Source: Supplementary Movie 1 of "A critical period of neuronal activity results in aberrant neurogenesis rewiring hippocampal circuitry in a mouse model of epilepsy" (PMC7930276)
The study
The authors label granule cells born in the adult mouse hippocampus (dentate gyrus) by injecting retroviruses that infect dividing cells. They raise or lower the activity of these cells at different ages, in control mice and in mice given pilocarpine to induce epilepsy, and study cell development, wiring, seizures and calcium.

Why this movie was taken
It is part of the calcium imaging of about 2-week-old adult-born granule cells in acute hippocampal slices (250 µm) from sham mice, which did not receive pilocarpine. From the text it is the baseline recording, before any drug. The retrovirus expresses the calcium sensor GCaMP6f (green, brighter when calcium rises). Single-panel widefield fluorescence at room temperature. The methods give 2 frames per second and a 60 s baseline; the file has 61 frames and no printed clock, so its exact time span is unsure. Scale bar 30 µm. No cell is labelled in the frames.

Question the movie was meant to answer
What does the calcium signal of these young cells do over time without any drug, and in which cells?

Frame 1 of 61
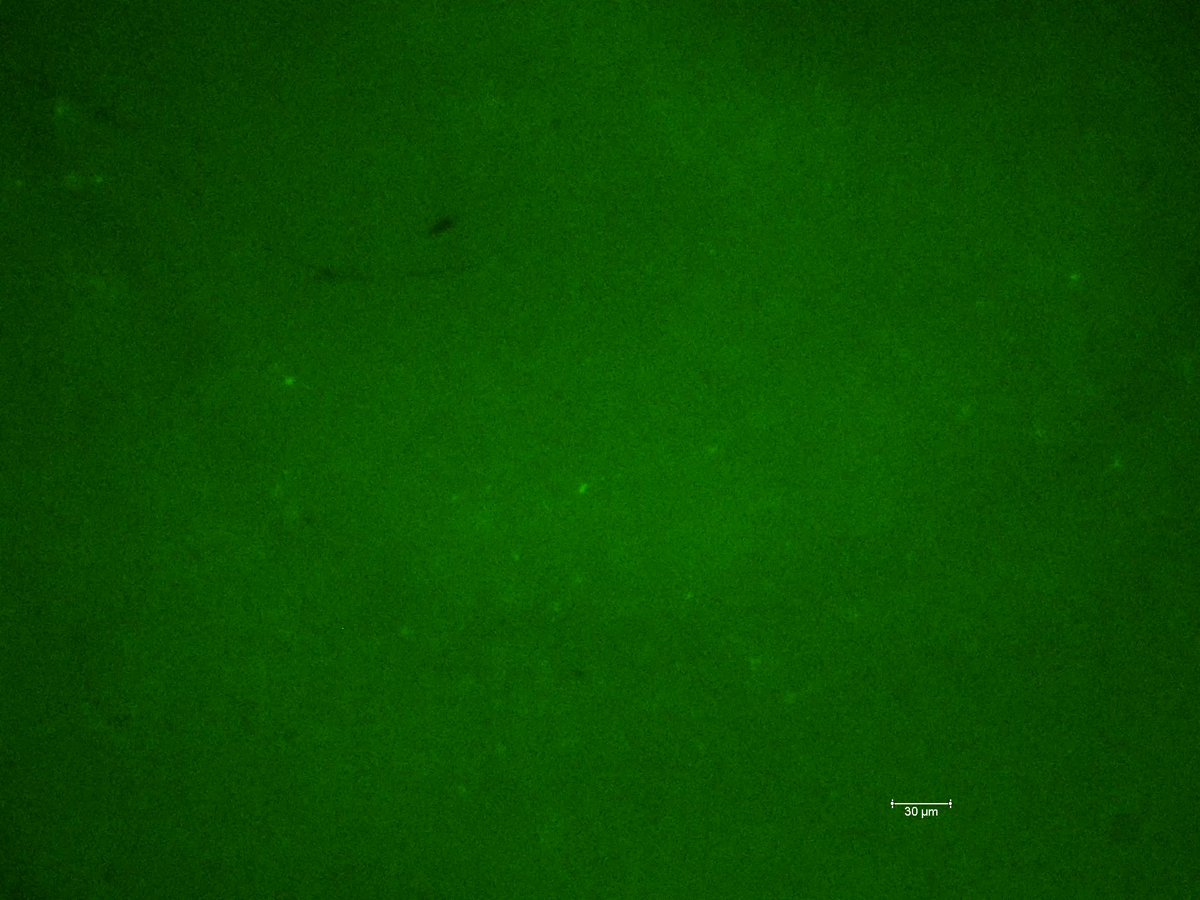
The system is a small cohort of granule cells born in the adult dentate gyrus about two weeks before this recording, in a slice from a mouse that never had pilocarpine. The retrovirus integrates only into dividing cells, so GCaMP6f should mark progenitors' progeny and leave the much more numerous mature granule cells dark. From other work, cells of this age are extending dendrites into the molecular layer, have high input resistance, and receive mainly GABA input that is still depolarizing, with few glutamatergic synapses. Depolarization can open their voltage-gated calcium channels, and calcium binding to GCaMP6f then brightens the cell. This baseline asks whether such events arise without a drug, and whether in single cells or together.

At this moment the labelled cells mostly look quiet, with low sensor signal: only sparse, faint spots rise above a diffuse haze, which is probably slice autofluorescence plus out-of-focus sensor. The brightest compact spots are only about 3–4 µm across, much smaller than a typical granule cell body of roughly 10 µm, so they are more likely parts of somata, processes or autofluorescent debris than whole cells. One frame cannot separate raised calcium from high sensor expression; only change over time will identify active cells.

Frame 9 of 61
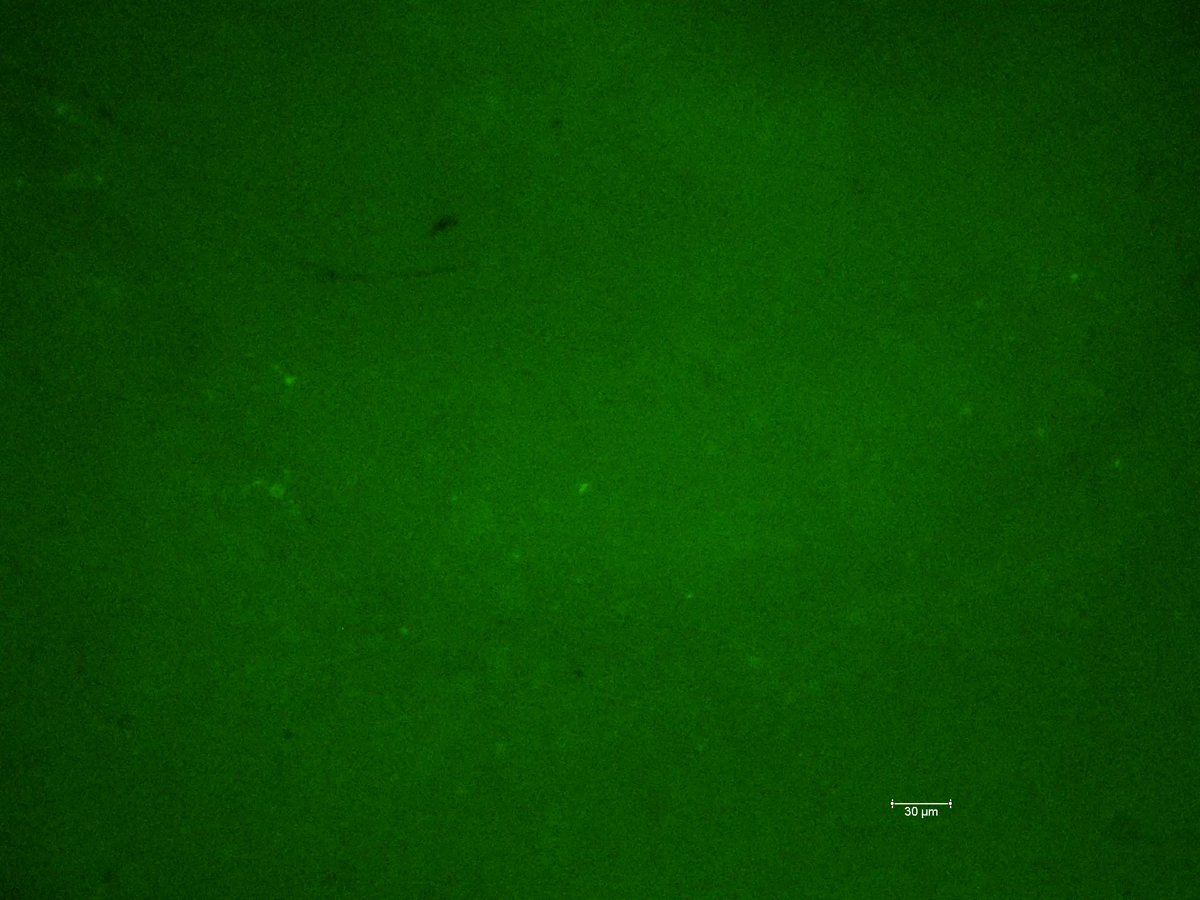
One young granule cell has become active without any drug. Left of centre, a cell that was nearly invisible brightens between frames 5 and 6, a single step of about 0.5 to 1 s. It is dimmer by frame 8 and bright again in frame 9. The signal fills a rounded body about 8 µm across and a short, thin, curved process reaching at least 18 µm from the centre of the soma, as expected if calcium rises in a soma and its neurite. The fast rise and partial fall suggest two separate calcium entries, probably through voltage-gated channels opened by depolarization. The frames cannot say whether GABA, glutamate or intrinsic firing triggered them.

The same soma is very faintly raised in frames 1 to 3 and sinks to its lowest by frame 5. This is probably the tail of an event from just before the recording, so frame 6 may not be the start of its activity.

The steady bright spot just above this cell, and the dimmer speck beside it, keep their brightness, so they probably reflect constant sensor or autofluorescence. The haze fades by about 4% through bleaching, which cannot produce an on-off-on pattern. So far the activity is local, not shared across the cohort.

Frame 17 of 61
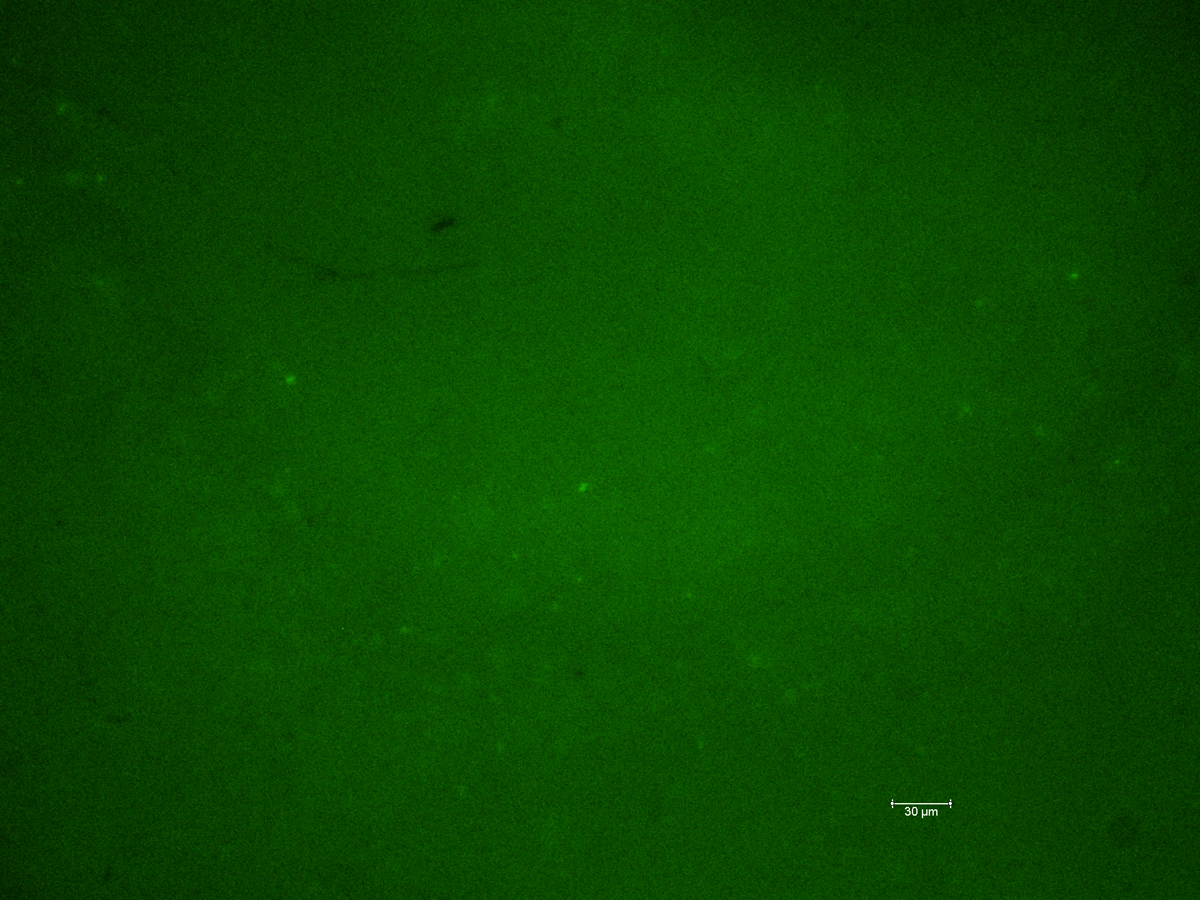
The same young granule cell fires a third calcium transient and largely recovers again, so its activity is repetitive, with no drug present. After frame 9 its soma fades over about four frames, until it is barely visible at frame 13. Soma and short process then brighten together in one step at frame 14, and by frame 17 the soma has lost nearly three quarters of that rise. Both falls follow a similar course, with a time constant of a little over two frames, or roughly 1 to 2 s. This fast rise and slower fall fit a brief calcium entry followed by clearance, probably by plasma-membrane and ER pumps and exchangers. GCaMP6f itself releases calcium with a half-time near 0.3 s at 20 °C [PMC5138832], so the sensor slows the fall but probably does not set it. The recovery argues against the sustained calcium load of a dying cell.

The process drops faster than the soma: one frame after the peak it has lost nearly three quarters of its signal, while the soma has lost about two fifths. A thin neurite, with more membrane per volume, would be expected to clear calcium sooner.

The onsets, near frames 6, 9 and 14, are unevenly spaced, but three events cannot separate intrinsic firing from irregular synaptic drive. The neighbouring spots stay steady through the frame 14 event, making a focus shift unlikely and leaving only one clearly active cell.

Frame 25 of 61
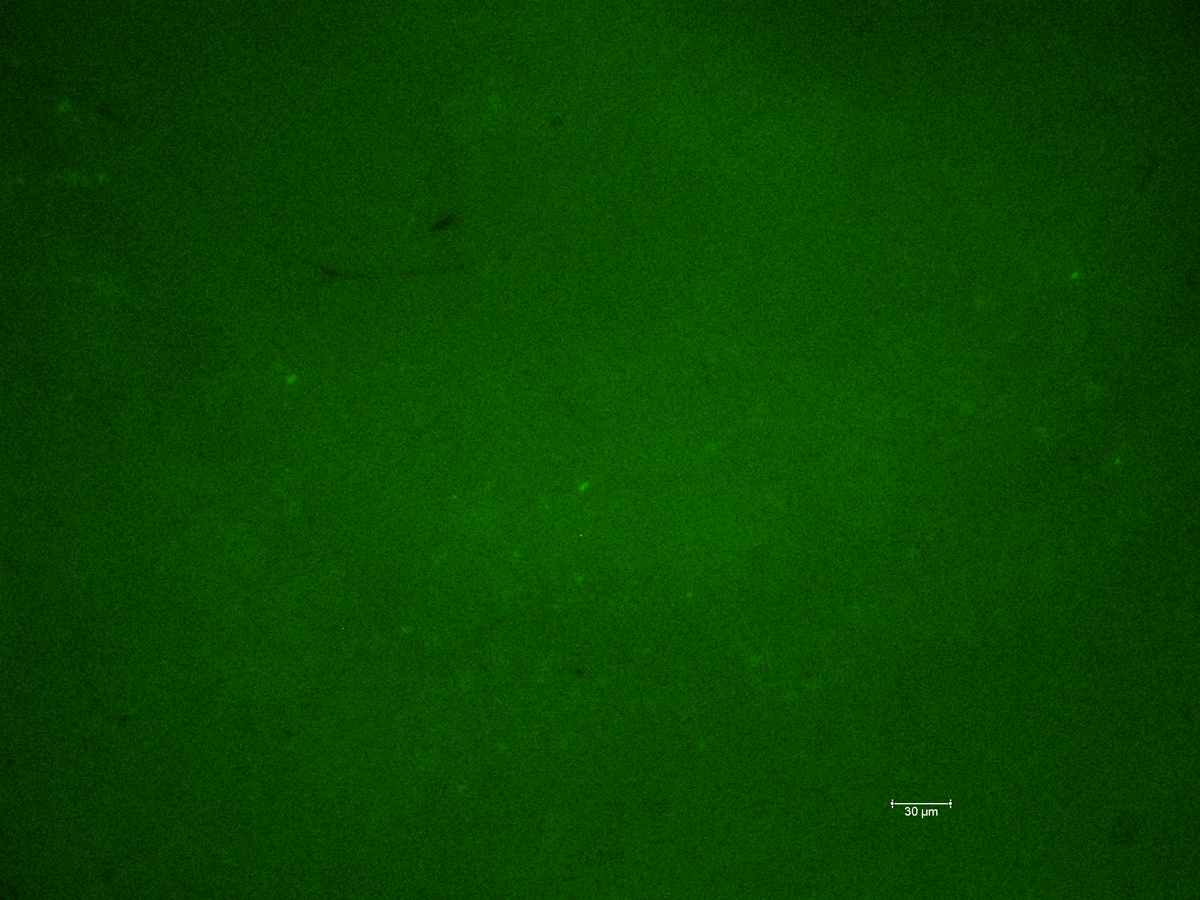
The young granule cell that fired three transients has gone quiet. The faint trace of its soma at frame 17 can no longer be told from background by frame 25, and no new rise appears in between. Its earlier events took several frames to fade, so another of similar size should have been caught. At least 11 frames have now passed since the frame 14 onset, compared with gaps of about three and five before. This weakens the idea of a regular pacemaker and fits a short burst followed by a pause, perhaps from irregular synaptic drive or from calcium-activated potassium currents outlasting the burst; the movie cannot choose between these.

No other labelled cell takes over. The steady bright spots persist, and some faint ones dim slightly, probably from focus or bleaching. A pinpoint that appears near the centre by frame 20 and stays constant is too small and too sharp for a soma, and is probably a camera pixel.

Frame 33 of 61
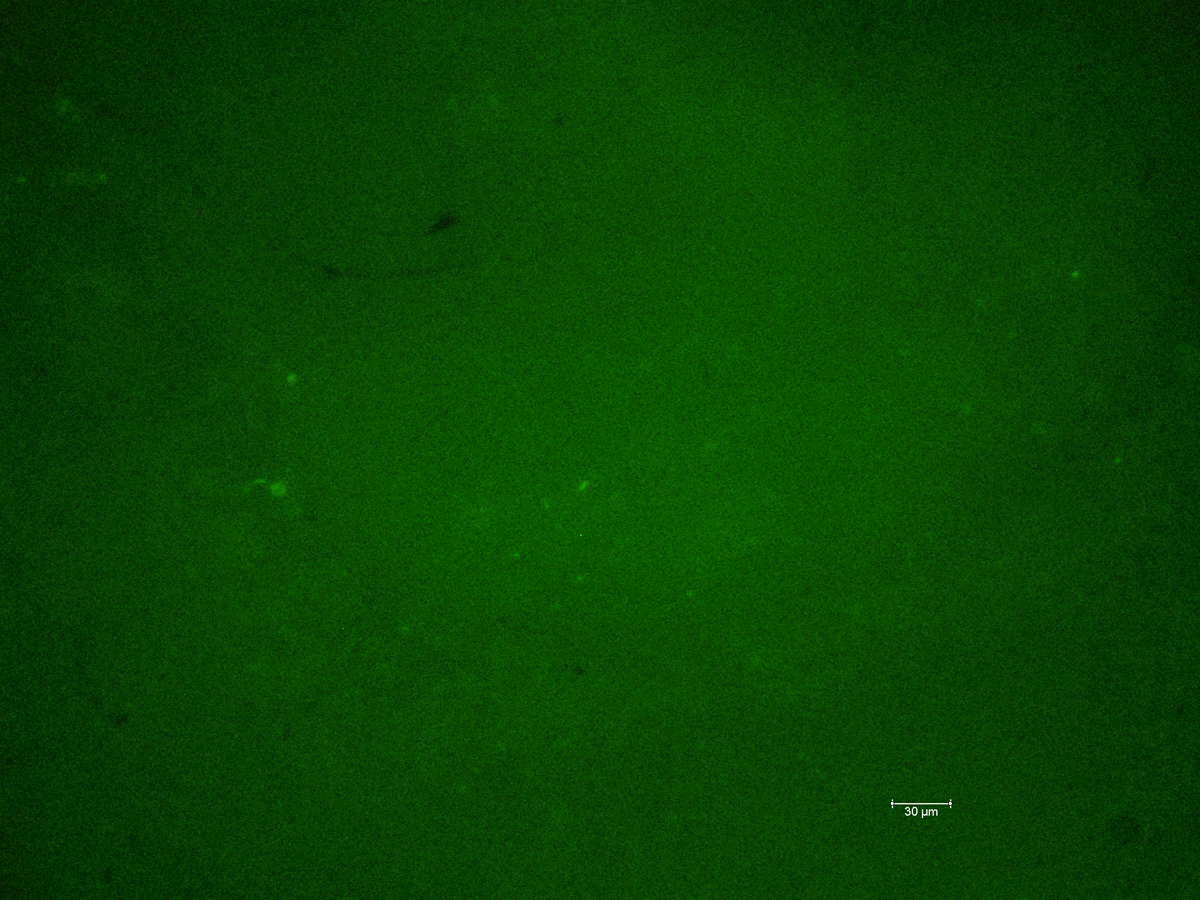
The young granule cell has ended its pause and begun a second, stronger group of calcium transients, still without drug. Undetectable through frame 28, its soma and curved process light up together at frame 29, step up again at frame 31 to well above any earlier peak, dip at frame 32 and return to the same height at frame 33. The steps at frames 29 and 31 are nearly equal, and the second starts before the first has cleared, so calcium from separate entries probably summed. The frame 33 peak climbs no higher than the one at 31, as expected if entry and clearance come into balance or the sensor nears its ceiling.

This supports the burst-and-pause reading: about 15 frames separate this onset from the frame 14 event, against two to five between events within a group. A slow intrinsic burst rhythm or clustered synaptic input could both produce this, and one pause cannot tell them apart. The two-frame spacing inside the burst is the shortest this frame rate can resolve, so the true rhythm could be faster.

Between peaks the process loses a larger share of its signal than the soma, about half against a quarter at frame 32, which again fits faster calcium clearance in a thin neurite. The recovery also shows the silence was not loss of the cell. No other labelled cell clearly joins in.

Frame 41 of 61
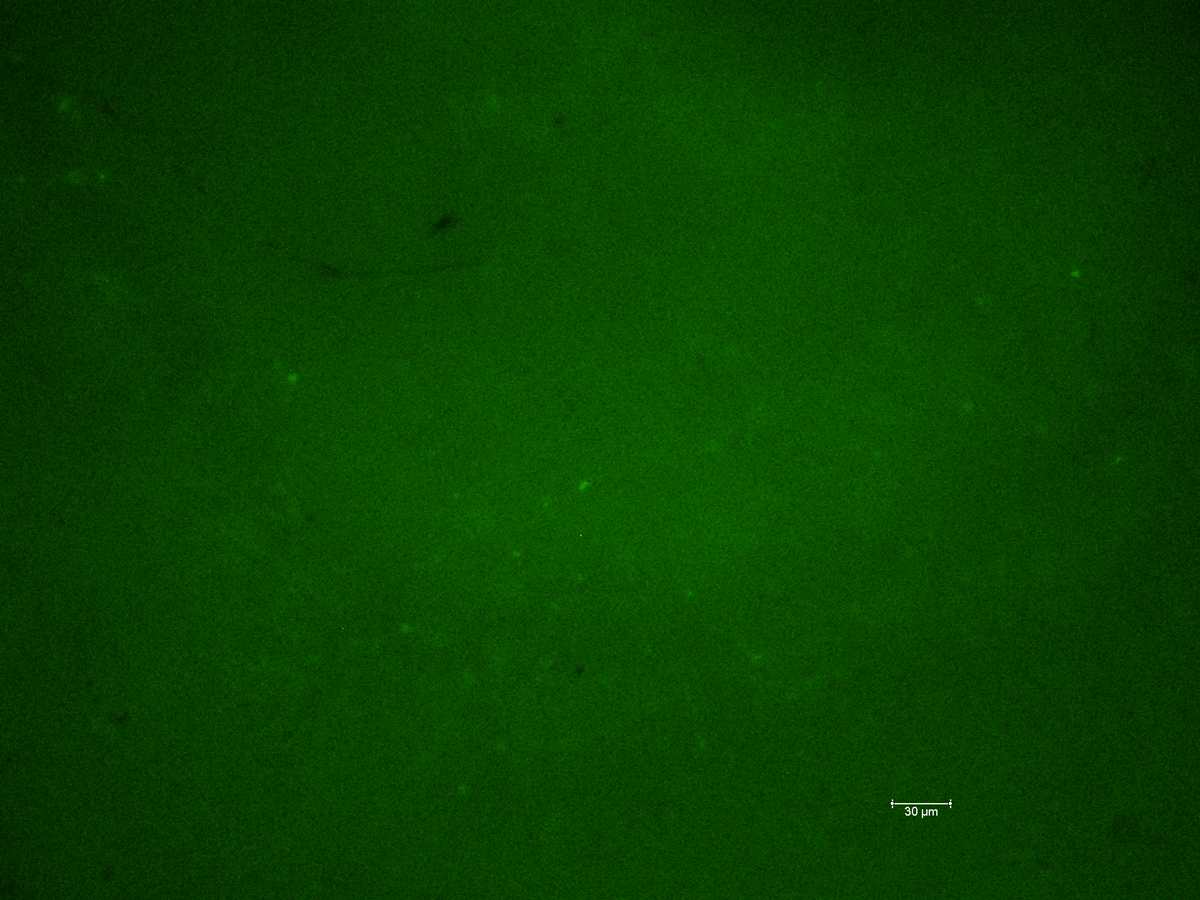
The young granule cell fires once more, at frame 35, then ends its second group of transients and clears the calcium. Its soma dips at frame 34, returns at 35 to the height of the two previous peaks, falls through frames 36 and 37, is only a trace by 38 to 39 and cannot be told from background by frame 41. No fresh rise interrupts the fall after frame 35, so calcium entry has probably stopped while pumps and exchangers restore the resting level.

The burst thus holds rises at frames 29, 31, 33 and 35. The three later peaks are equally high, so this burst reaches a ceiling instead of climbing with each entry. The soma's fall has the same time constant as before, just over two frames. It stays visible longer because it starts brighter, not because clearance has slowed, so the larger load has not overwhelmed the pumps.

The process falls about twice as fast, with a time constant near one frame. Because this is a difference in rate, a dimmer signal reaching the noise first does not explain it; a thin neurite clearing calcium sooner does.

Two bursts, each with full recovery, argue against progressive calcium overload. The other spots show no comparable rise and fall, so activity remains confined to this one cell.

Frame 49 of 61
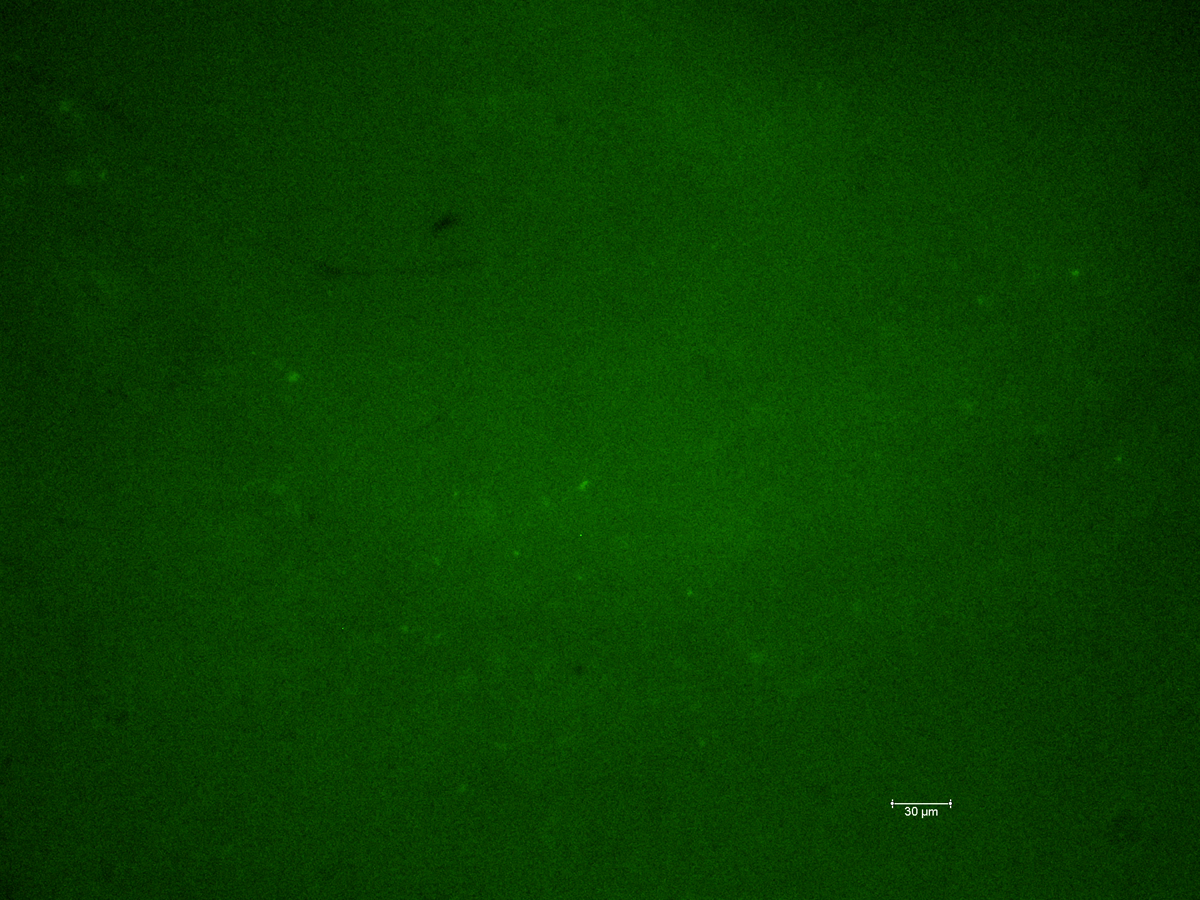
The young granule cell stays silent for most of this interval and starts to stir at its end. From frame 41 to 48 neither soma nor process rises above the frame-to-frame flicker, and a transient like the earlier ones would have been seen. At frame 49 both brighten faintly together, the soma to about a sixth of its tallest peak. Because soma and process rise in the same frame and the rise is well above the noise, this is probably a small calcium entry or the start of a larger one.

This stirring comes 14 frames after the last clear rise, at frame 35, close to the 15-frame gap before the second burst. Counted from the first rise of each group it comes 20 frames after frame 29, against 23 between frames 6 and 29. The similar gaps lean toward a slow recurring rhythm, but two intervals cannot exclude chance timing of synaptic input. Small depolarizations that open few calcium channels could also go undetected, so a dark sensor does not prove electrical silence.

No other labelled cell shows a transient. The steady spots persist and the fainter ones only flicker, so the activity seen so far remains sparse and uncoordinated.

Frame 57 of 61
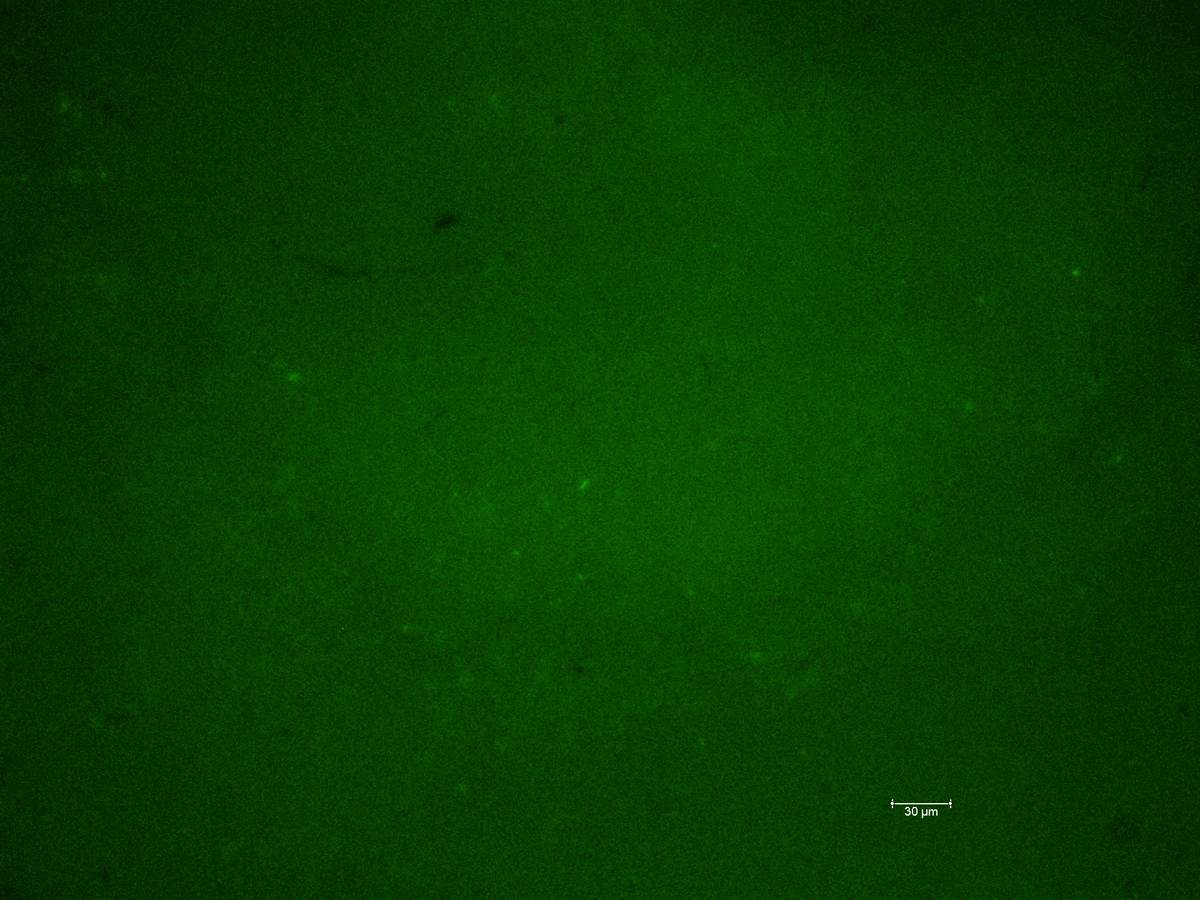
The young granule cell's stirring at frame 49 grows into a third active period, which it then clears. Its soma jumps at frame 50, dips at 51 and peaks at 52; the process follows the same pattern and is clearer at 52 than at 50. The dip between the peaks points to two calcium entries two frames apart, the same spacing as in the second burst, but here the group stops after them and peaks lower.

Clearance is prompt: the soma dims at frame 53, is weak at 54 and is near background by 56. Its time constant is slightly under two frames, similar to or a little shorter than after the earlier events, so the shorter visible tail mostly reflects a lower starting point. The process again falls about twice as fast as the soma.

The groups' first rises now stand at frames 6, 29 and 49, or 20 to 23 frames apart, and each later group began 14 to 15 frames after the last rise of the one before. That favours a slow recurring rhythm, but two intervals are few, the number of transients per group varies, and the first group may have begun before the recording. The rhythm could be intrinsic or arise from unlabelled, hence invisible, partners. No other labelled cell clearly joins in.

